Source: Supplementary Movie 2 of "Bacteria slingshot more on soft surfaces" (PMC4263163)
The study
The authors film single Pseudomonas aeruginosa cells crawling with type-IV pili on coverslips grafted with the heat-sensitive polymer PNIPAAM, whose softness changes between 30 and 37 °C, and ask whether surface softness affects how the pili are used.

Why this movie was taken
It shows one ΔfliM cell (no flagellum) on a long-brush surface at 37 °C, where the polymer layer is collapsed and hard; a companion movie shows 30 °C. Top panel: bright-field image, no fluorescence, with the tracked trajectory overlaid; 1 and 2 appear to mark the two tracked cell poles. Bottom panel: speed |V(t)| in µm/s against time in s. Blue marks motion classed as pulling actions, red marks slingshots (fast motions, detected with a speed threshold of 0.09 µm/s). The printed clock runs from 2 s to 872 s, about 2 s per movie frame; original acquisition was 10 frames per second. No scale bar is visible.

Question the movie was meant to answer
How does the cell move over this surface, and how are the two classes of motion distributed along its path and over time?

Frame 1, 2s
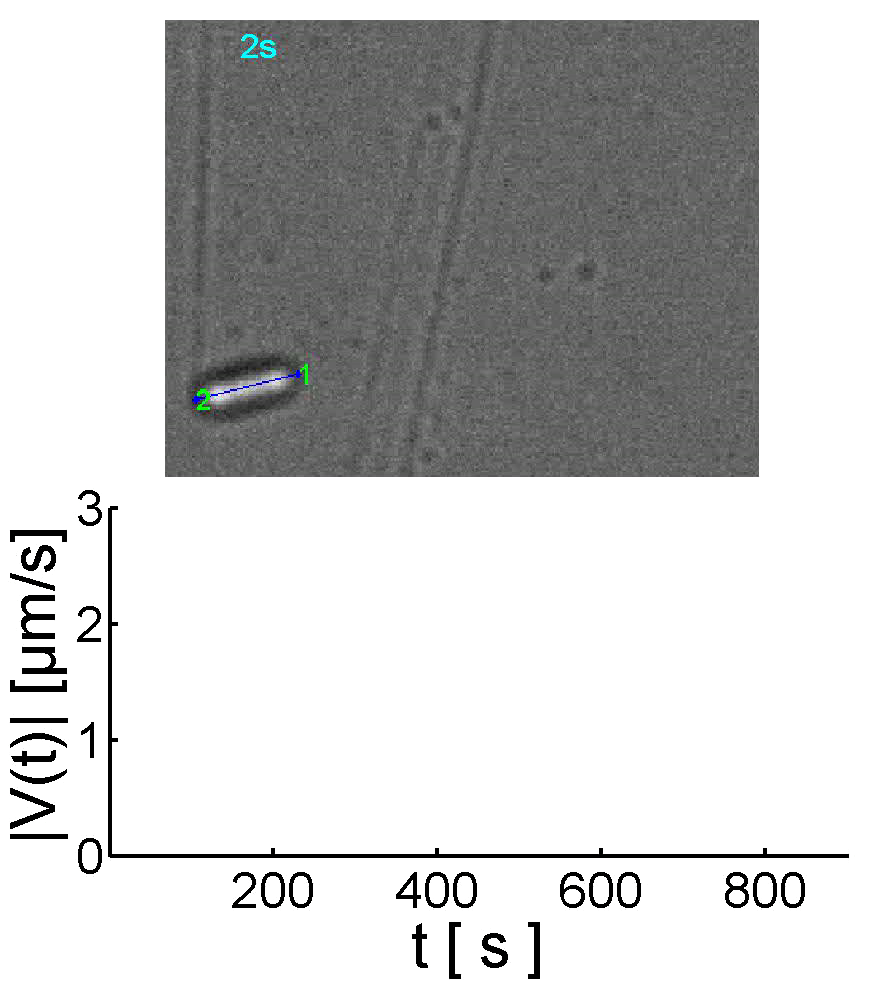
A single Pseudomonas aeruginosa rod is about to crawl using type-IV pili alone, since ΔfliM leaves it without a flagellum. In this species, these thin filaments of PilA subunits emerge mainly at the cell poles. The ATPase PilB drives their extension; once a tip sticks to the surface, PilT powers disassembly at the base, and the shortening filament drags the body along. Several pili can pull against one another under tension. Earlier work on twitching attributes slingshots to the sudden release of one such pilus, which lets the remaining tension snap the cell quickly sideways or around, whereas pulling moves it slowly. The pili are too thin to see here, so their activity must be inferred from how the two poles move.

The collapsed, hard PNIPAAM should give pilus tips a firm anchor that yields little under load, and the experiment asks how such a surface shapes the balance between pulling and release.

At 2 s the cell lies flat, with its whole length against the surface and both poles tracked, rather than standing upright on one pole. It has no neighbours to push or guide it. No path or speed has accumulated, so neither its leading pole nor its pilus activity can be judged yet.

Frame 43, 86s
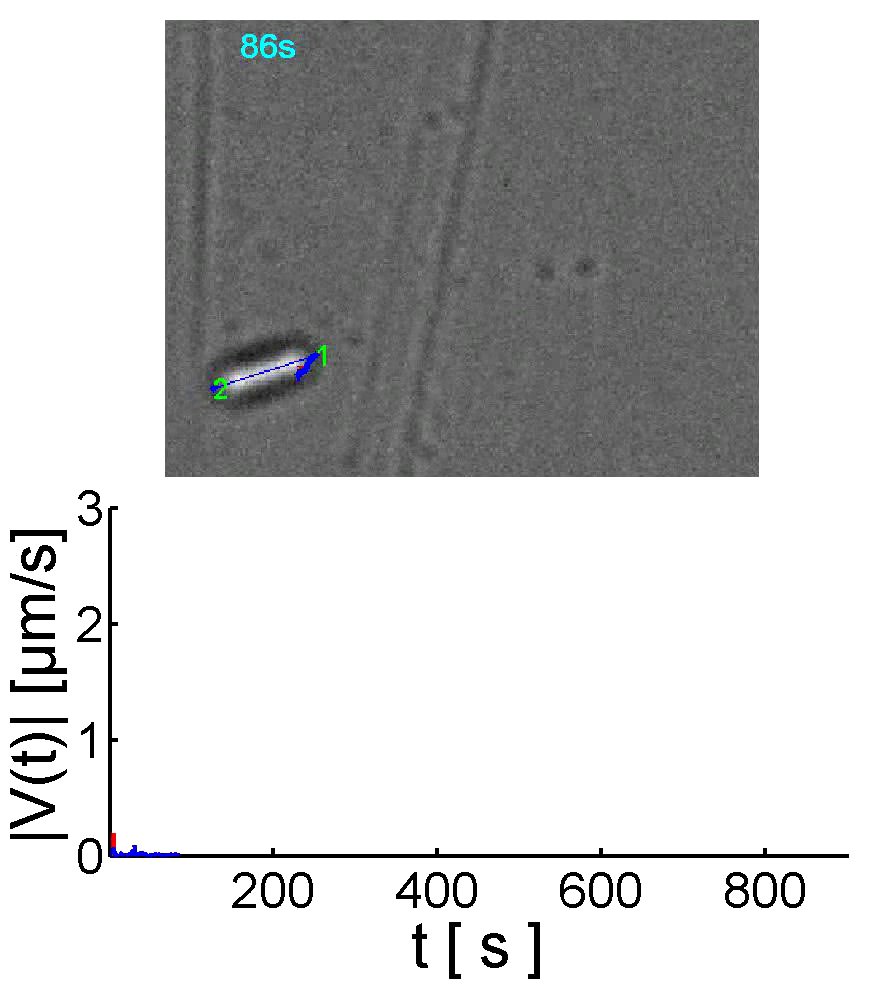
The cell creeps forward with pole 1 leading, most likely because pili anchored ahead of that pole are slowly being retracted. Over 84 s both poles advance only about a fifth to a quarter of a body length, while fixed marks on the surface shift by only about 2% of that length, so this is crawling rather than stage drift. The cell travels obliquely to its long axis and turns only slightly, so the net pull probably comes from one side of the leading pole, with the trailing body dragged along.

Pulling dominates the record. One slingshot, near 0.2 µm/s, occurs in the first few seconds and barely displaces the cell. A second event near 30 s sits right at the threshold, about 0.09 µm/s: the trace shows it as pulling, but the path carries a tiny slingshot mark where pole 1 steps sideways by about 5% of a body length while pole 2 stays put. The rest lies close to zero. Unloaded pili elsewhere retract at roughly 0.5–1 µm/s, so these probably work against body adhesion or opposing pili. Both fast moves could be small tension releases, but tracking noise cannot be excluded.

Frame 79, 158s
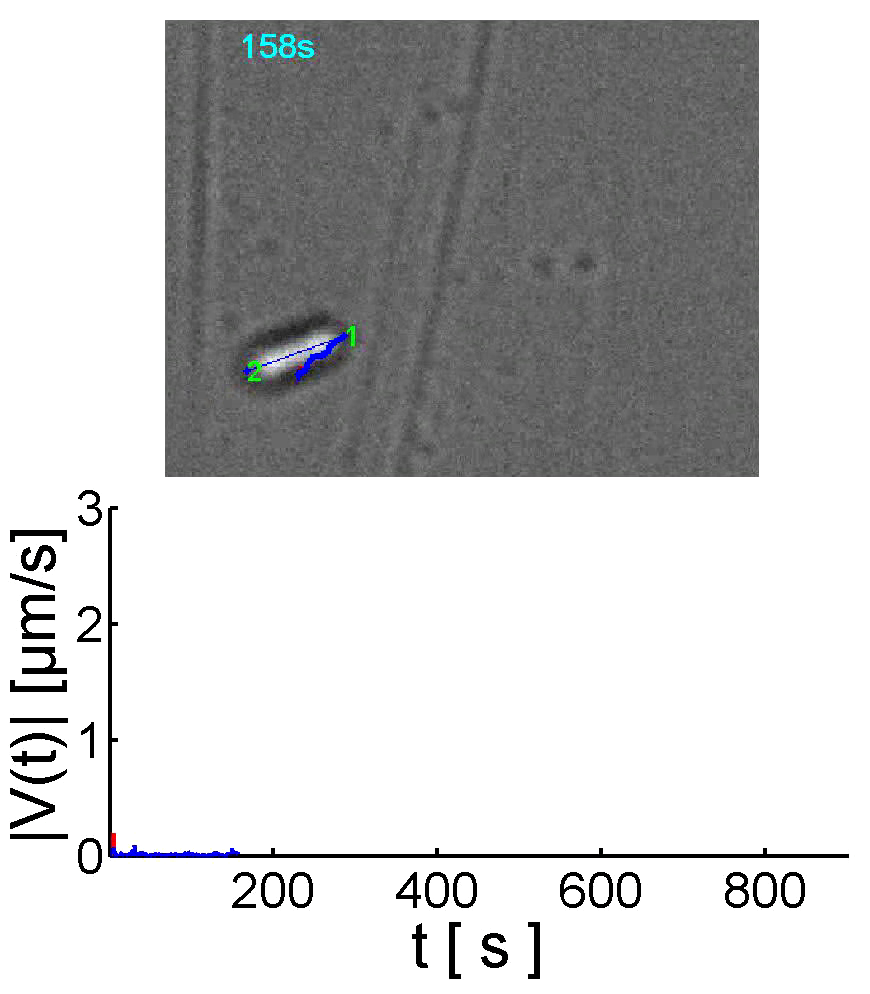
The cell keeps hauling itself forward with pole 1 leading and has not reversed, so pilus traction remains biased toward that pole. Both poles advance by about a third of a body length in 72 s while the cell's orientation hardly changes. The body is therefore sliding as a unit rather than pivoting around a stuck end.

Pole 1's path is stepped: a stretch nearly along the cell axis up to about 122 s gives way to a more oblique one. The net pull probably shifts as pili anchored in different directions take over, although uneven body adhesion could also deflect the cell.

Progress is uneven too. The largest advance comes after 146 s, matching a small speed peak near 150 s that stays below the slingshot threshold. One pilus may have briefly out-pulled the others, or some resistance may have given way without a full snap. All new motion is classed as pulling, so slow pulls, not the early slingshot, account for nearly all the distance gained.

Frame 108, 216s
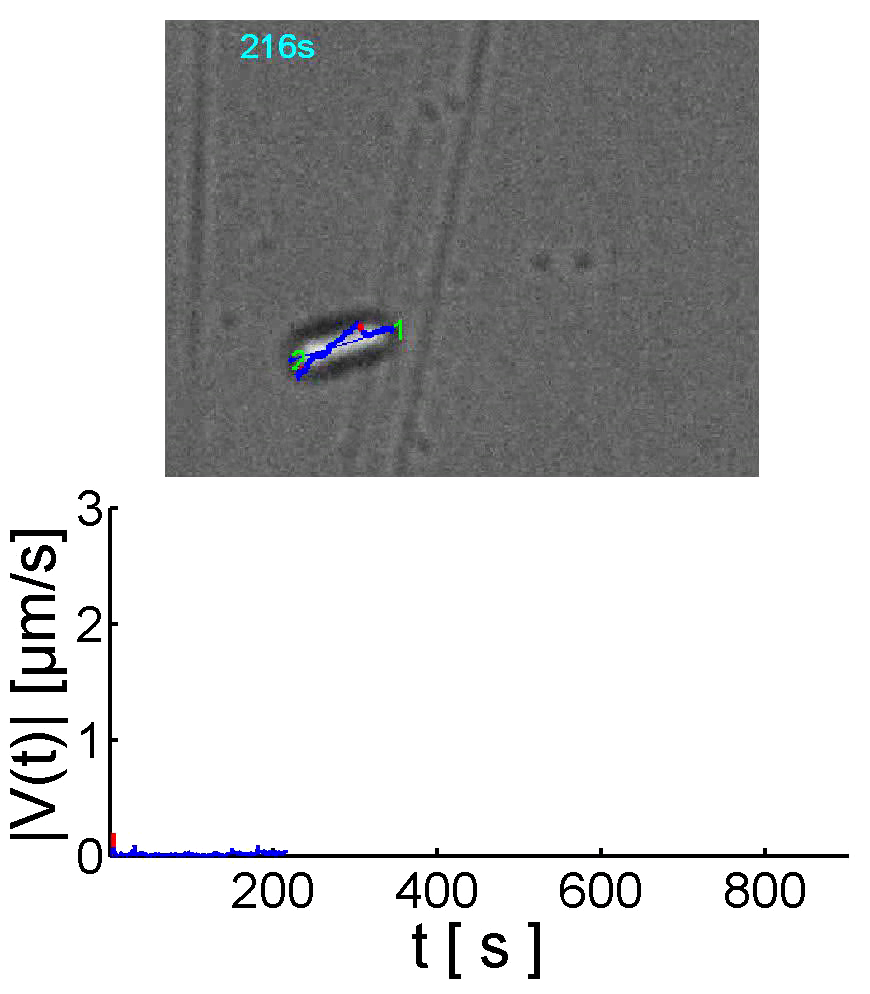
The cell now makes a small release-like move and then settles into faster forward hauling. Until about 178 s, pole 1 is drawn obliquely forward and to one side, with the trailing body following. Between 178 and 186 s, pole 1 swings back to the other side while pole 2 hardly moves, so the body turns a few degrees about its rear. The path is marked as a slingshot only at this turn.

A pilus holding pole 1 to that side probably detached, letting tension from other pili or the stuck body pull the pole back. The release was weak: the peak near 182 s is only about 0.1 µm/s, barely at threshold, and the trace does not clearly show it as a slingshot.

Pole 1 then gains over a quarter of a body length in 30 s, almost along the cell axis. With the opposing pull reduced, the remaining pili may be better aligned, though patchy adhesion could also explain this. Slow pulling still provides nearly all the travel; the slingshot mainly redirects it.

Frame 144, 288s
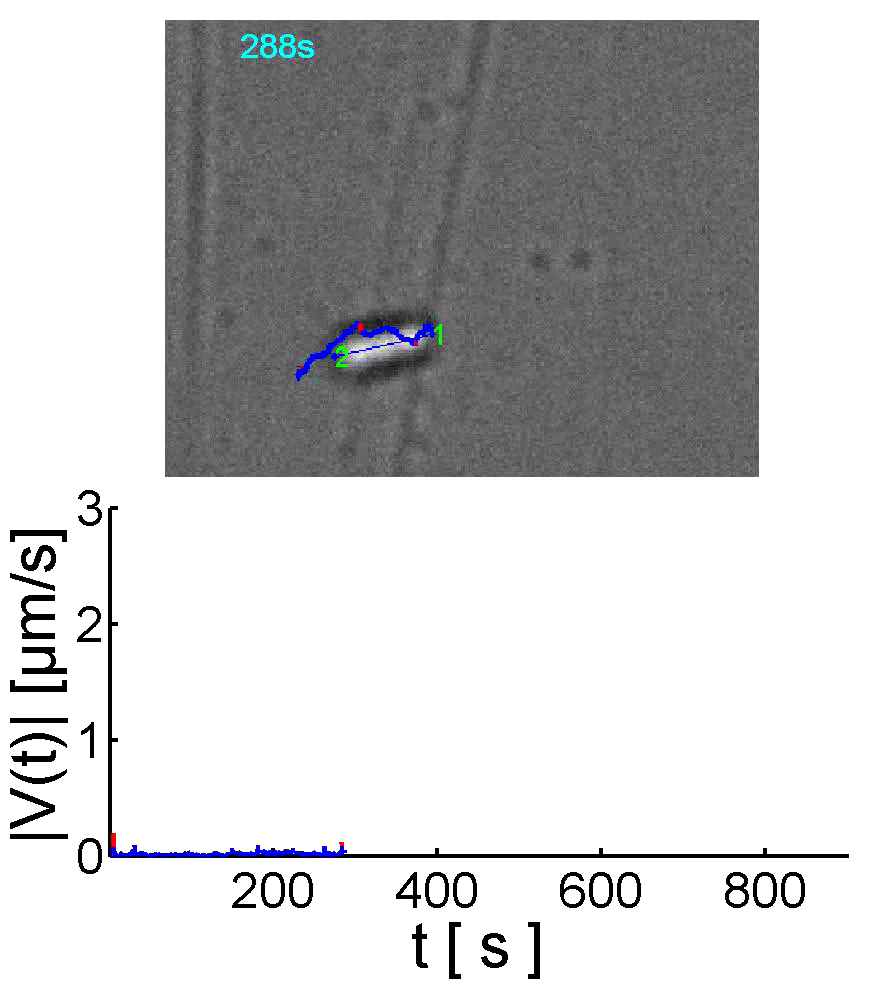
The cell is alternating sideways pulls as it crawls, and the last one ends in a slingshot. Until about 240 s, pole 1 advances obliquely while the body turns roughly 10° toward that side. It then veers to the other side, with a short slingshot mark at the corner. The pili bearing most of the load have probably changed there, whether by one detaching or by a new one taking hold. Progress then slows to about half its previous rate, as expected if pili now pull partly against each other, though stronger body adhesion would do the same.

From about 252 to 276 s the whole body moves obliquely toward that other side, about 40° off its long axis and with almost no rotation. It then shifts back between 276 and 288 s, the rear moving further than the front, as the trace reaches a slingshot peak of about 0.12 µm/s near 284 s. A sideways-holding pilus has probably let go, or a stuck rear has come free.

The cell still gains about 0.4 body length with pole 1 leading, mostly by pulling; the mark on the path and the peak in the trace each accompany a change of direction.

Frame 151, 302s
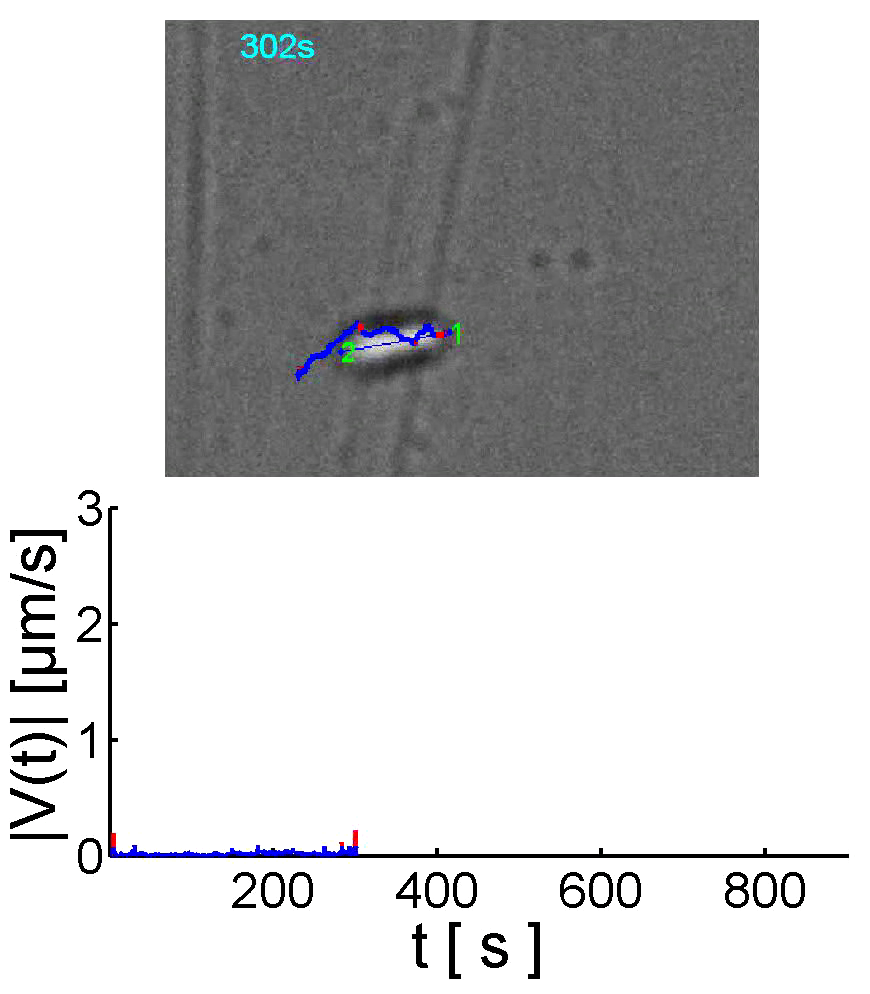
The cell speeds up, with pole 1 still leading, and now makes release-like moves that carry it forward, not just around a corner. In 14 s pole 1 advances about a sixth of a body length, nearly along the cell axis and at roughly twice its recent average rate. Pole 2 advances less and shifts slightly sideways, so the body turns a few degrees toward its heading. The tracked poles also separate by about a tenth, too fast for growth; the body outline stays the same length, so the pole tracking has changed rather than the cell.

A slingshot mark appears at pole 1 by 294 s, then pulling resumes. At about 302 s a separate slingshot peak reaches 0.2 µm/s, as pole 1 steps forward and the rear slips sideways. Probably an opposing or rear attachment gave way, letting tensed front pili draw the body into line. A stuck patch of cell envelope coming free would look the same.

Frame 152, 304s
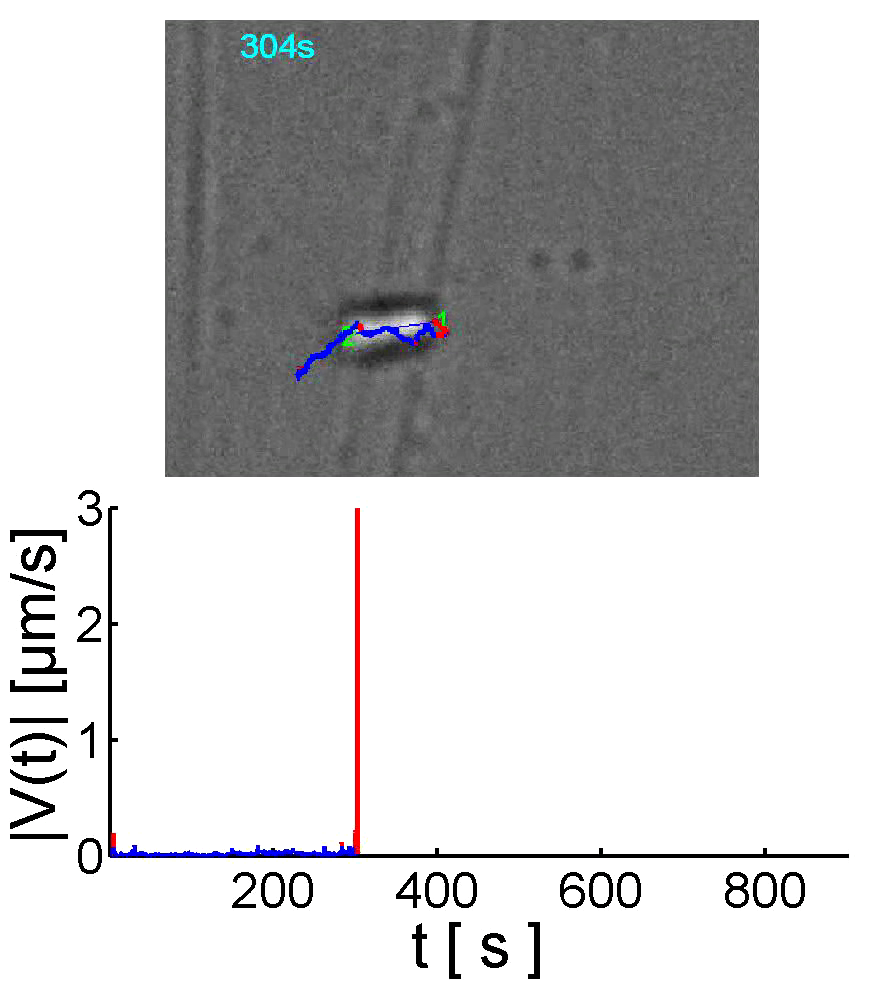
The cell makes its first unmistakable slingshot: stored tension suddenly goes, and the body snaps sideways and slightly back. Within 2 s the whole rod shifts by about a seventh to a sixth of its length, the rear mostly sideways and pole 1 both sideways and backward, with little rotation. Marks on the surface stay still, so the cell itself jumped.

The speed spike reaches at least 3 µm/s, the top of the axis, roughly fourteen times the previous peak. That exceeds known PilT-driven retraction speeds, so motor shortening alone is unlikely. Probably a pilus holding the front forward and to the other side detached after the slow pulling had loaded it, and the opposing pili or stretched body contacts recoiled. In a model of this species' twitching, such jumps need nearly antiparallel pili under high tension, one of which lets go (PMC5385500). One event cannot show whether the hard layer helps such load build up.

The tracked poles also move closer again, although the body outline keeps its length, so part of pole 1's backward step is a tracking shift that could exaggerate the peak. The body as a whole still moves sideways and a little backward.

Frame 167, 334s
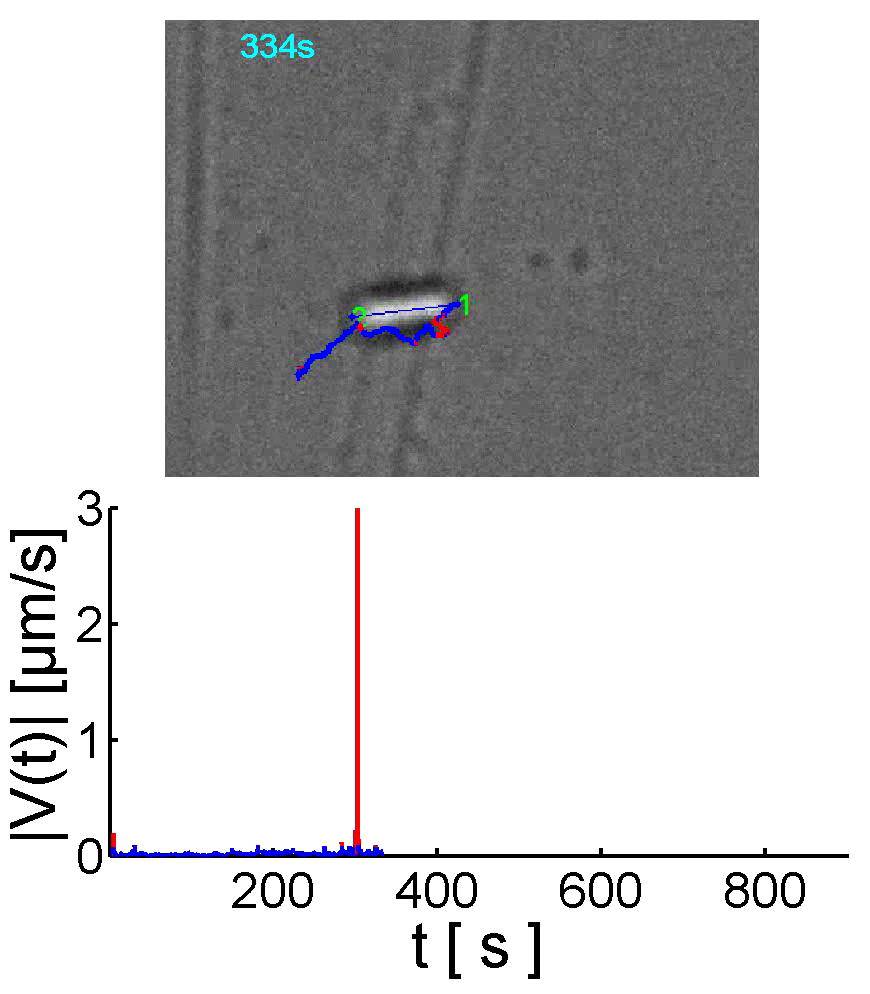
The cell goes back to slow pulling after its large snap, with pole 1 still leading, so the release did not end pilus traction or reverse its polarity. Pole 1 moves about a quarter and pole 2 about a fifth of a body length in 30 s, a pace similar to the best pulling stretches before the snap. The speed trace stays near zero apart from a small slingshot of about 0.13 µm/s just after the snap and one at threshold near 326 s, when the rear steps sideways, so no second large tension release occurs.

Pole 1 moves first while pole 2 lags, and the tracked poles move apart again within about 6 s, although the body outline keeps its length. The body then shifts obliquely: it recovers the ground lost to the backward recoil but keeps moving toward the same side as the snap. After about 324 s the rear moves further to that side than the front, turning the rod only about 3°.

The pili on that side have probably kept shortening now that their opponent is gone, or front pili have re-anchored there, while the rear came along once its adhesion yielded. A pilus pulling at the rear could also produce that late step.

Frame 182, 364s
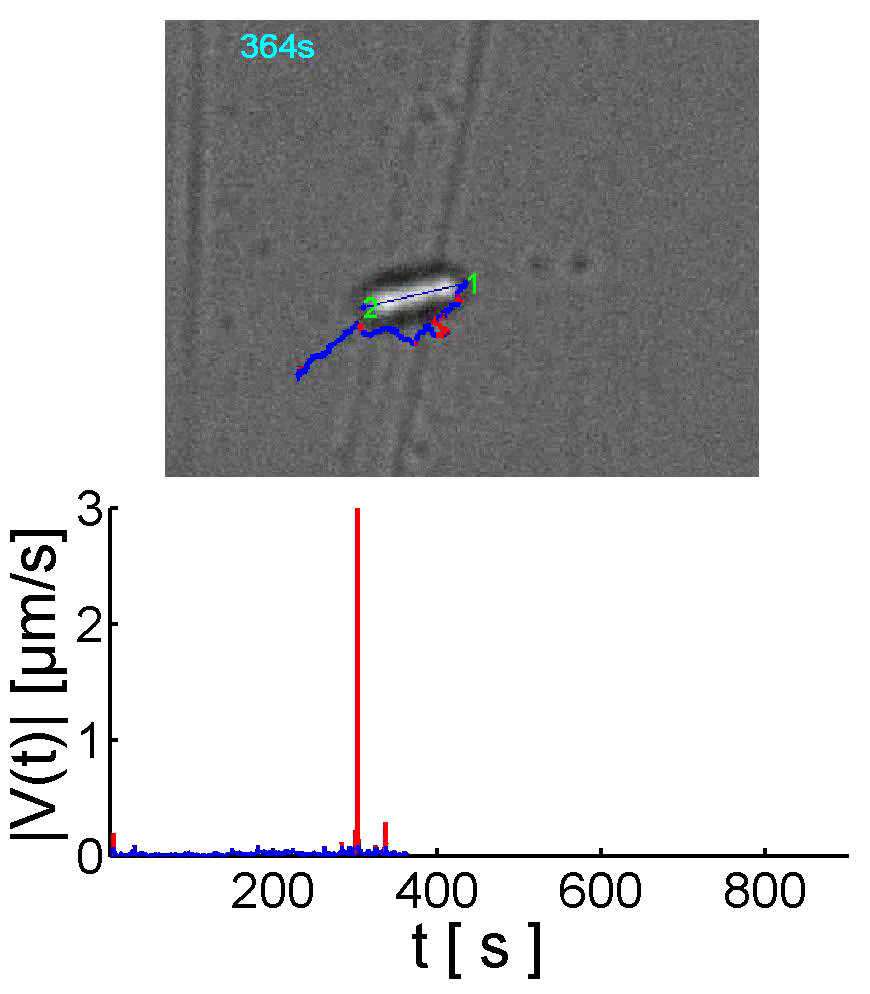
The cell makes a smaller slingshot that swings its front sideways, then slows and hauls itself on with pole 1 still leading. By 338 s pole 1 has jumped about a tenth of a body length to the side while pole 2 stays almost in place, turning the rod a few degrees about its rear. The peak of nearly 0.3 µm/s is well below the 304 s snap, but tops the other slingshots. It carries pole 1 further to the side it was already heading, so a pilus or envelope contact holding the front back probably let go. Because this speed lies within the known range of PilT-driven retraction, a pilus suddenly shortening under less load could also explain it.

Pulling then adds little: pole 1 creeps on and nearly stalls around 354 s. The rear follows in two small steps, before 350 s and after 358 s, as expected if its adhesion yields intermittently.

